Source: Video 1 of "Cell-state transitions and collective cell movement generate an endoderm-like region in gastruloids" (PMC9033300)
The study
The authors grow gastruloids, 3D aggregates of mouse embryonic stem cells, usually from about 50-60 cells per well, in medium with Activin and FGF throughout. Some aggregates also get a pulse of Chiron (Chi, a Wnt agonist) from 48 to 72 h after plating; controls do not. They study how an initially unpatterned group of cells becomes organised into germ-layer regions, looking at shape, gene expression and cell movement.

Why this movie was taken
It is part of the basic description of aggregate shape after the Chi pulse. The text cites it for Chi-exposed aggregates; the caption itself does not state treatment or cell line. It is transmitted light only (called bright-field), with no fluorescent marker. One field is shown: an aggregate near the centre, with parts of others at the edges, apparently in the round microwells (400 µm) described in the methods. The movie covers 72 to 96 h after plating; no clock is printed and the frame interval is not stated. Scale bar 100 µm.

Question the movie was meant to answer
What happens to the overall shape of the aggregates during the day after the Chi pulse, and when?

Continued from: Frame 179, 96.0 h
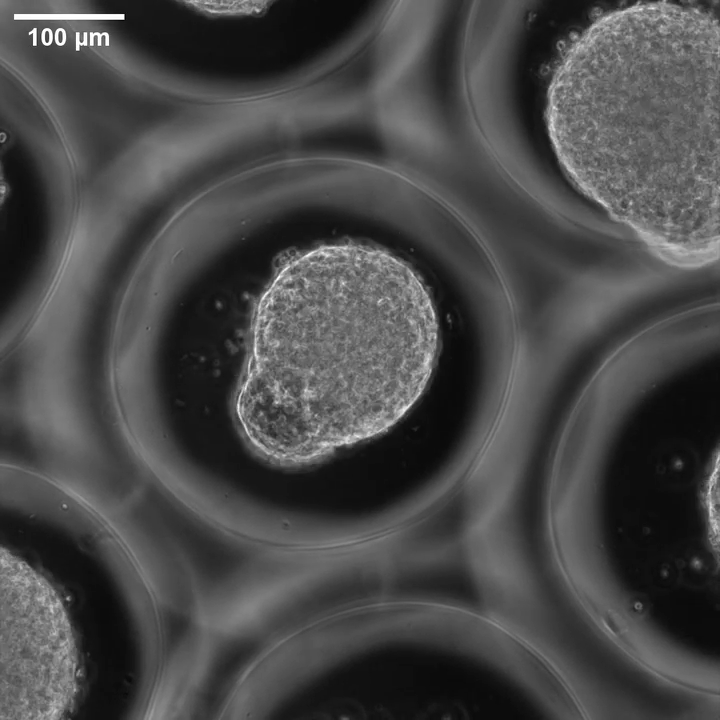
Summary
A gastruloid is a ball of embryonic stem cells that must generate asymmetry without extraembryonic tissue. Cell adhesion and cortical tension probably keep it round; Wnt activation, presumably from the earlier Chi pulse, could make some cells change fate, adhesion or packing. The central aggregate began as a near-sphere about 120 µm across at 72 h and grew to roughly 140 µm by 76.4 h, faster than 11-14 h cell cycles (PMC6541595) would explain, so spreading or looser packing probably added to division. It lengthened reversibly near 78 h and had rounded up by 80.6 h, consistent with temporary edge traction. From about 82 h one end tapered and kept its direction. That end carried a dim cap near 89 h, which became a lobe by 91 h. An indentation deepened from about 93 h, and at 96 h the lobe was a distinct, darker and coarser domain on a body about 165 µm wide, with a total length near 220 µm. The study's E-cadherin-GFP recording of this same aggregate shows a bright patch already about 20 µm off centre at 72 h; it moves outward from about 81 h, reaches some 70 µm and ends as the lobe. The lobe is thus E-cadherin-rich and the body E-cadherin-poor; its fate remains inferred.

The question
The fully visible aggregate goes from nearly spherical to asymmetric, with a blunt lobe, and its length-to-width ratio rises from about 1 to roughly 1.3. The 72.0 and 76.4 h frames show the mostly round phase, 83.7 h the taper, 91.1 h the early lobe and 96.0 h the separated lobe. A persistent asymmetry thus starts around 82 h and becomes clear after 91 h, with only modest elongation. The larger neighbour develops a bulge from about 90.6 h and a clear lobe by 92.8 h, supporting a shared tendency, but others stay rounded where visible or are too cropped. This movie has no control or stated treatment. In the study's plate movie, made with larger mosaic aggregates, unpulsed aggregates stay round to 103.7 h while many pulsed ones become pointed, clearly by 99 h. That supports a role for Chi without proving it for this aggregate.

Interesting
1. The patch of E-cadherin-rich cells was off centre before the outline changed, and its outward movement began just before the taper. Sorting or collective movement of these cells may build the lobe; a slow roll carrying a pre-existing patch to the rim could mimic part of it. I am confident of the match between patch and lobe, unsure of the cause. Two-colour light-sheet imaging of E-cadherin and Brachyury, then FoxA2 and cleaved caspase-3 staining, would test this.

2. The aggregate elongated near 78 h and then rounded up before a lasting asymmetry formed. The advancing end was away from the E-cadherin-rich patch, which kept its direction, so this looks like a separate, reversible deformation; tissue tension may erase such changes. Confidence is low to moderate. Imaging on non-adhesive surfaces, with and without acute myosin inhibition, would separate floor traction from internal forces.

3. The ragged surfaces of the central aggregate and one neighbour became smoother by the final hours. Surface cells may have compacted, begun epithelialising or been shed. The smoothing is fairly clear, its mechanism is not. Mosaic membrane labelling would follow those cells, and ZO-1, laminin and E-cadherin staining would test for an epithelial surface.

